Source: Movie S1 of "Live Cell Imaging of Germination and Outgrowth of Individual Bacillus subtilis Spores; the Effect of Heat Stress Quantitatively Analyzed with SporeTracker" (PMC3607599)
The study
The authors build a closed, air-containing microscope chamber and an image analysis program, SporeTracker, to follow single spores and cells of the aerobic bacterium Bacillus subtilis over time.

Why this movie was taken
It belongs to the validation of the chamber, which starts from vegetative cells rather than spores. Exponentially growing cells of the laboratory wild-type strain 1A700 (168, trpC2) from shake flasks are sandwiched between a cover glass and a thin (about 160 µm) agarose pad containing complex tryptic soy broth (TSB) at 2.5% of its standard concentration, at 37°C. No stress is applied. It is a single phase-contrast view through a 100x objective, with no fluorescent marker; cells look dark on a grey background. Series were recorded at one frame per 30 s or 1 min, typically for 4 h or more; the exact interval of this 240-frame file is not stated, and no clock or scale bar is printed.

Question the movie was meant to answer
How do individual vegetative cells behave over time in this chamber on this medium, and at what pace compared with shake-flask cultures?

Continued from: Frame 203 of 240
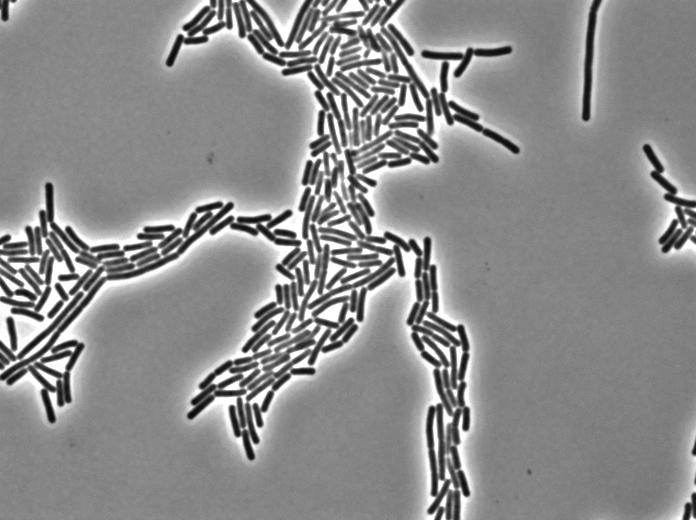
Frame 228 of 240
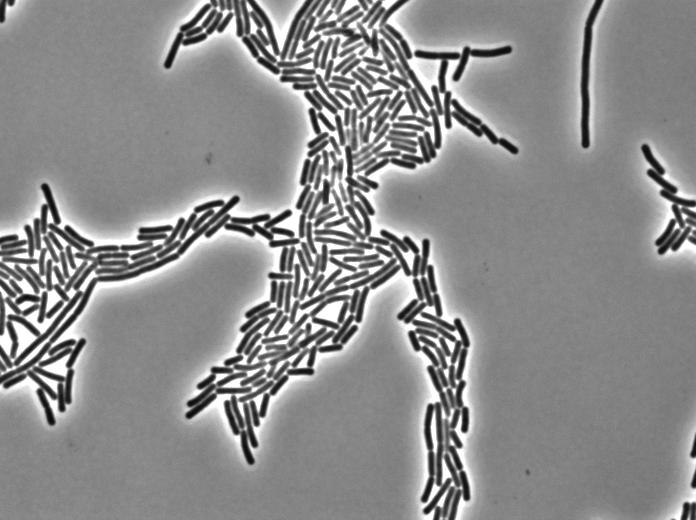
The cells are still growing, but on an even smaller budget. Exposed rods lengthen only about 1.05 to 1.15-fold in 25 frames, a doubling time of well over 100 frames. The strand entering from beyond the field keeps advancing its tip, fairly evenly but more slowly than in the last interval. If the whole strand pushes, a falling tip speed from a lengthening strand means growth per unit length is falling too, which fits a shared supply running down but not which one.

Packed cells yield early: within the first few frames the fan beside the neck collapses into stacked parallel rows, probably releasing compression. The dark segment in the neck, already present when the interval opens, stays in place throughout and stands out more strongly as a compact rod, probably a cell forced over its neighbours or tilted; a second, longer dark rod at the top of the neck also persists.

Wall splitting continues more gradually. The end rod of the forked branch's lower arm hinges at mid-cell in the second half of the interval, then its halves begin to separate, while outer rods of the descending chain swing outward. Faint kinks now mark the entering strand, which nonetheless stays joined. No cell visibly lyses or becomes phase-bright.

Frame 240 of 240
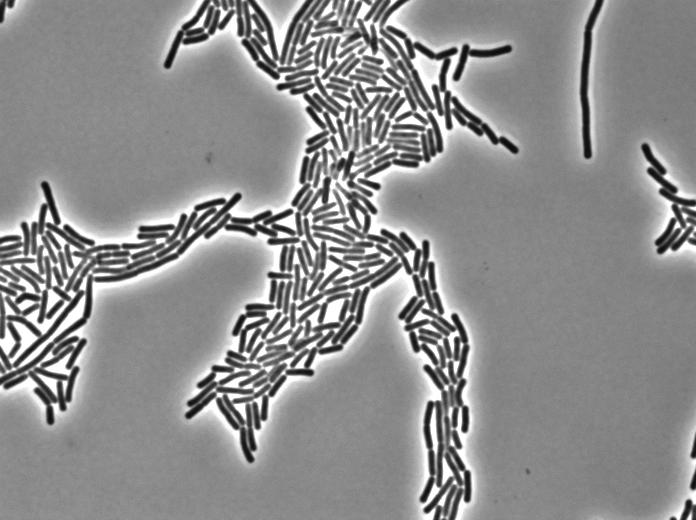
The cells end the movie still growing, but too slowly for one exposed rod's elongation to be measured reliably over twelve frames. The strand entering from beyond the field shows it best: its tip keeps advancing, now a little under a pixel per frame and about a third of its fastest pace, and its kinks deepen without any joint breaking.

Division and wall splitting outlast fast growth. Around frame 231, the long dark segment in the neck abruptly shortens and tilts, leaving two short dark segments side by side, probably cells separating or shifting under compression. Two or three frames later the forked branch's upper rod begins to hinge at mid-cell, probably at a septum begun earlier, and the lower cluster's edge rods swing outward. Beside the left cluster, a boundary strand bows, then folds sharply at a joint.

Overall, after a brief adjustment the chamber supports brisk initial growth, doubling in about 25 frames, then gradual slowing to well over 100. Dilute nutrients running out is my leading guess, but falling oxygen remains possible. No phase-bright spores or clear lysis appear.

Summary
Vegetative *B. subtilis* rods elongate by building side wall, divide internally with septa, and later separate as autolysins split the shared wall. Founders from five sites grew at once but took about ten to twenty frames to reach full pace (doubling 31-40 frames at first, then about 24), which they held to about frame 56. The pace slowed from about frame 72, including in the isolated right-hand lineage. Doubling took roughly 50-70 frames by frame 100, stayed near 50-80 in exposed rods through about frame 149, and was near 150-175 in the rods traced late in the movie. Growth had not stopped by frame 240. Septation and wall splitting outlasted fast growth, turning a few long rods into many short ones.

Elongation against surface friction probably buckled the early chains. From about frame 110, weakened joints failed one after another, often abruptly, and freed rods slid into parallel stacks. Jumps in separate lineages coincide no more often than chance, so local failure explains them. In other work, strain 168 typically forms chains during exponential growth and yields more single cells and doublets on entering stationary phase [PMC13277317], which fits chains breaking up as growth slows. A shared shrinking supply probably slowed the cells; the dilute nutrients are my leading guess, with falling oxygen possible. No clear lysis or phase-bright spores appeared.

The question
Partly answered. Frames 1-56 show flask-grown cells adjusting briefly, then growing and dividing briskly in every traceable lineage, so the chamber supports them initially. Frames 72-110 show gradual slowing, and frames 149-240 a further drop to slow growth that persists. The pace in minutes is uncertain: one frame per minute gives a best doubling near 24 minutes, whereas 30-second frames would give an implausible 12. Movie S2 overlaps the left part of this field and shows the same cells with exactly half as many frames, yet its legend names 2.5% LB rather than TSB, so one of the medium labels is probably wrong. It runs on past this movie, and its colony outline stops expanding at about the equivalent of frame 280. No flask culture is shown, so the comparison cannot be made from this movie alone. Late rates from single exposed rods are also imprecise, and lineages leaving the field or becoming crowded limit tracking. The cause of slowing remains unresolved.

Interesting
1. Visible rods shorten strikingly between frames 1 and 240. Cells may divide at smaller size as growth slows, as nutrient-poor *B. subtilis* does partly through UgtP [PMC5889556], or septa hidden inside early rods may exaggerate the change. The shortening is clear; its cause is moderately uncertain. A membrane dye with FtsZ-GFP, repeated in a *ugtP* mutant, would separate these.

2. The strand entering from beyond the field stays joined while others fragment (frames 178-240). Its cells may have low SigD-driven autolysin expression, as in known chaining subpopulations, or simply less stress on their joints. This is speculative; a *hag* or *lytF* promoter reporter would test it.

3. Outer tips stop one after another while the cluster fills in behind them: the top lineage's lower right arm at about frame 110, just before its joint lets go, the lower tail at about 121, and the upper right arm at about 158. Their end rods still elongate. The joined strand's tip keeps advancing, though its speed falls to about a third between frames 178 and 240. Cell separation may stop push reaching the edge, with adhesion pinning tips. The pattern is clear, the mechanism a guess. Autolysin mutants and pads of different stiffness would test it.

